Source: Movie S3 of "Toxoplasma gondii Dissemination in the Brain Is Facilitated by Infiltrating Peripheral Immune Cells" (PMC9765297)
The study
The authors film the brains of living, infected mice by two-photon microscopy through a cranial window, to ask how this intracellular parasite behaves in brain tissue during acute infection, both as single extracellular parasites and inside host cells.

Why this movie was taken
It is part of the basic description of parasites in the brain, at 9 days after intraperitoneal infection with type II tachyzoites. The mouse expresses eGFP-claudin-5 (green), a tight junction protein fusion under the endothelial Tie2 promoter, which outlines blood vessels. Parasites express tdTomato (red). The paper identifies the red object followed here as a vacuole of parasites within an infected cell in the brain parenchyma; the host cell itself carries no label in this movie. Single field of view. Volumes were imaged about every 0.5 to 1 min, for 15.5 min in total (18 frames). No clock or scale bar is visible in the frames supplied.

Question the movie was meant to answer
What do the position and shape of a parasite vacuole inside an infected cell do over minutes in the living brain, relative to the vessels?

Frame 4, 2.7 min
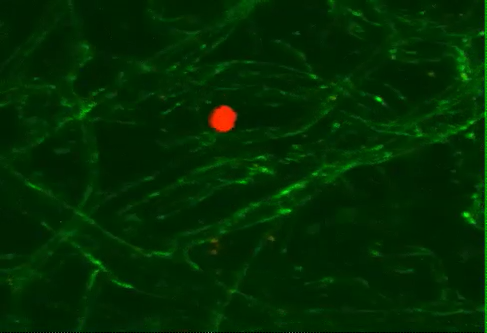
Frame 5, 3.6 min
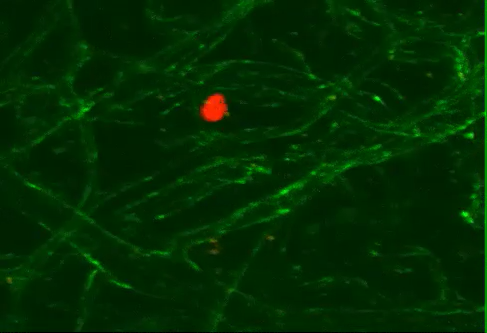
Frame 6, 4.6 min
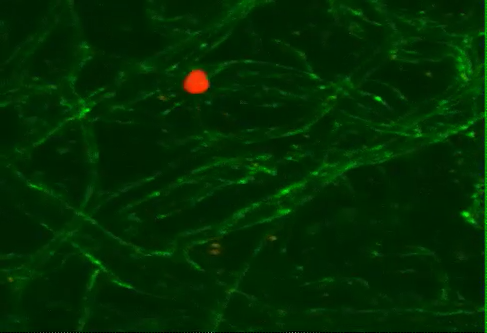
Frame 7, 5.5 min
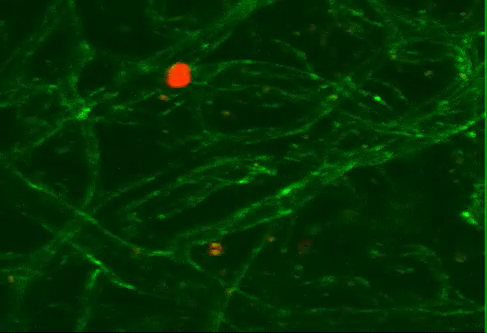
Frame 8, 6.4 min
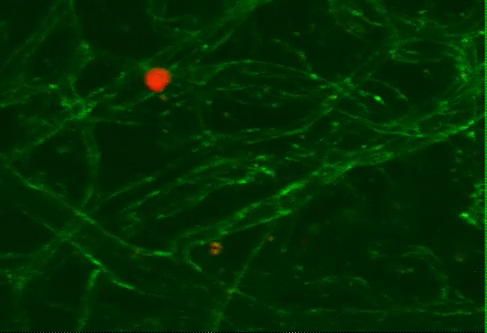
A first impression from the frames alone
A compact parasite vacuole travels several of its own widths through brain tissue in minutes, probably carried inside a motile host cell. Seen: the mass crosses a large part of the field as one body, with a path of roughly nine starting widths, while claudin-5 landmarks barely move. Established: parasites in an intact vacuole cannot glide through tissue. Inference: an unlabelled migrating host, plausibly a leukocyte, relocates a whole clutch of parasites at once. A cell loaded with so large a cargo might be expected to be slowed or anchored, so this could be a way of spreading infection within the brain without egress. Nothing in the movie identifies the host.

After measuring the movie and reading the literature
Parasite-filled cell crosses brain tissue within minutes
In this movie one ball of Toxoplasma parasites, probably carried inside an unseen moving host cell, travels about nine of its own widths through the living mouse brain in about 15 minutes, which the source paper already reports and measures.

What could not be tested comes first. The movie has no host label, no vacuole marker and no depth. Host identity, an intact vacuole and a wholly parenchymal route are therefore inference, and nothing shows parasites delivered to a new place.

The movement itself is real: 1 of 1 mass, in 18 of 18 frames. The centroid covers 259 px in XY and ends 211 px away, against a starting diameter of 28.8 px, about nine widths of path and seven of net travel. Vessels shift at most about 1.5 px and no frame repeats. It rests, then moves leftward with turns. It deforms reversibly (aspect ratio 1.06-1.86), and no frame shows parasites shed from it. Under its route the claudin-5 signal alternates between dark gaps and vessels, so it is not confined to one vessel line, though a projection cannot say whether it passes over, under or within them.

Some measurements weaken the picture. The mass dims about sixfold while a static spot does not, so it probably leaves the imaged depth; early frames are saturated, so size cannot be trusted.

A vacuole has no known motility of its own. Single motile tachyzoites in this brain average 1.37 um/min with confined tracks (n = 21). Carriage inside a motile host cell is the best reading. It recurs in tissue in 1 of 1 further movie and in vessels in 2 of 2; the one infected microglial cell stays within 10.4 px. S4 qualifies the picture: its cell pauses in 11 of 31 late steps and a second red body appears nearby. An infiltrating immune cell is likeliest, since 25 infected microglia were stationary and infected CD45+ cells move outside vessels. Against that identity, labelled infected CD45+ cells average only 3.35 um/min, while my rough scaling gives about 9.2 here.

The source paper reports this result. Fig. 1E is this movie; the text makes the same inference and Fig. 2 plots 13 infected cells. The nearest other paper opened, PMC4446200, filmed infected NK cells moving in lymph node.

The reader's extra points remain speculation. On slowing, the paper's infected CD45+ cells (n = 14) are slower than uninfected ones (n = 6; 3.35 against 7.70 um/min), which compares infection and not load.

Verdict: observation confirmed; host carriage well supported but inferred; spread without egress untested; the core is already in the source paper. The useful next test is speed against vacuole volume in labelled hosts, followed until parasites are released.

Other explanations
(1) Drift, stitching, repeated frames: excluded; shifts at most 1.5 px against 211 px. <1%.
(2) Free parasites gliding as a clump: 0 of 18 frames show shed red bodies (the same detector finds the small fixed spot); 21 single motile tachyzoites average 1.37 um/min with confined tracks. It cannot be excluded outright without a host label. About 3%.
(3) Passive carriage in blood or fluid: the green under the track alternates between gap and vessel, with turns and a stop. About 3%.
(4) Crawling in a lumen for part of the route: vessel signal lies under it at frames 6-7, 15 and 18, and a projection cannot tell over, under or within. S2, 1 lumen-crawling cell, stays between two walls, unlike this track. About 5% for the whole route.
(5) Meningeal or perivascular space rather than parenchyma: no depth given; the paper says parenchyma. About 20%, and compatible with host transport.
(6) Motile microglia as carrier: infected microglia hypermigrate in vitro (PMC6436526 abstract), but S5 (1 cell) and Fig. 4B (25 cells) are stationary, at 6 dpi rather than 9. About 5%.

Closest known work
PMC9765297 (opened, the source): same movie, same finding, same inference, quantified in 13 infected cells. Nothing about the core remains new.
PMC4446200 (opened, passages): nearest other paper; two-photon imaging of tdTomato Prugniaud-infected NK cells in mesenteric lymph node, hypermotile against bystanders. Same kind of event (infected immune cell moving with its parasites), different organ and labelled host. It also notes that infected T cells and neutrophils did not differ from uninfected ones.
PMC4583262 (opened, passages): infected dendritic cells show amoeboid hypermigration in collagen; in vitro.
PMC6436526 (abstract opening only): infected primary microglia hypermigrate in vitro.
PMC5901034 (abstract opening only): parasitized NK cells do not facilitate spread to the brain.
PMC3567047 (abstract opening only): motile non-neuronal cells in mouse meninges and upper cortex; bears on rival 5.
Left as new: only the untested cargo-size and no-egress speculation.

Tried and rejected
Drift, local deformation and duplicate frames: measured and rejected. Global bleaching: rejected, since the static orange spot rises while the mass falls, though that spot is noisy and partly autofluorescent. Real shrinkage: not claimable because of early saturation and likely depth change. A fixed-threshold area exaggerated shrinkage, so half-peak outlines were used. Shed parasites: none found in 18 frames. S4 path of 2027 px included two field shifts; re-tracked in segments. S5 path of 844 px was label jumps; re-tracked locally. In S4 a second red body of up to 644 px appears near the main one from about frame 31 on, so "always one body" holds for S3 and not as a general rule. S1 bodies enter and leave the small field and were not linked into tracks. Cargo-size literature search found nothing on that point; searches were few.

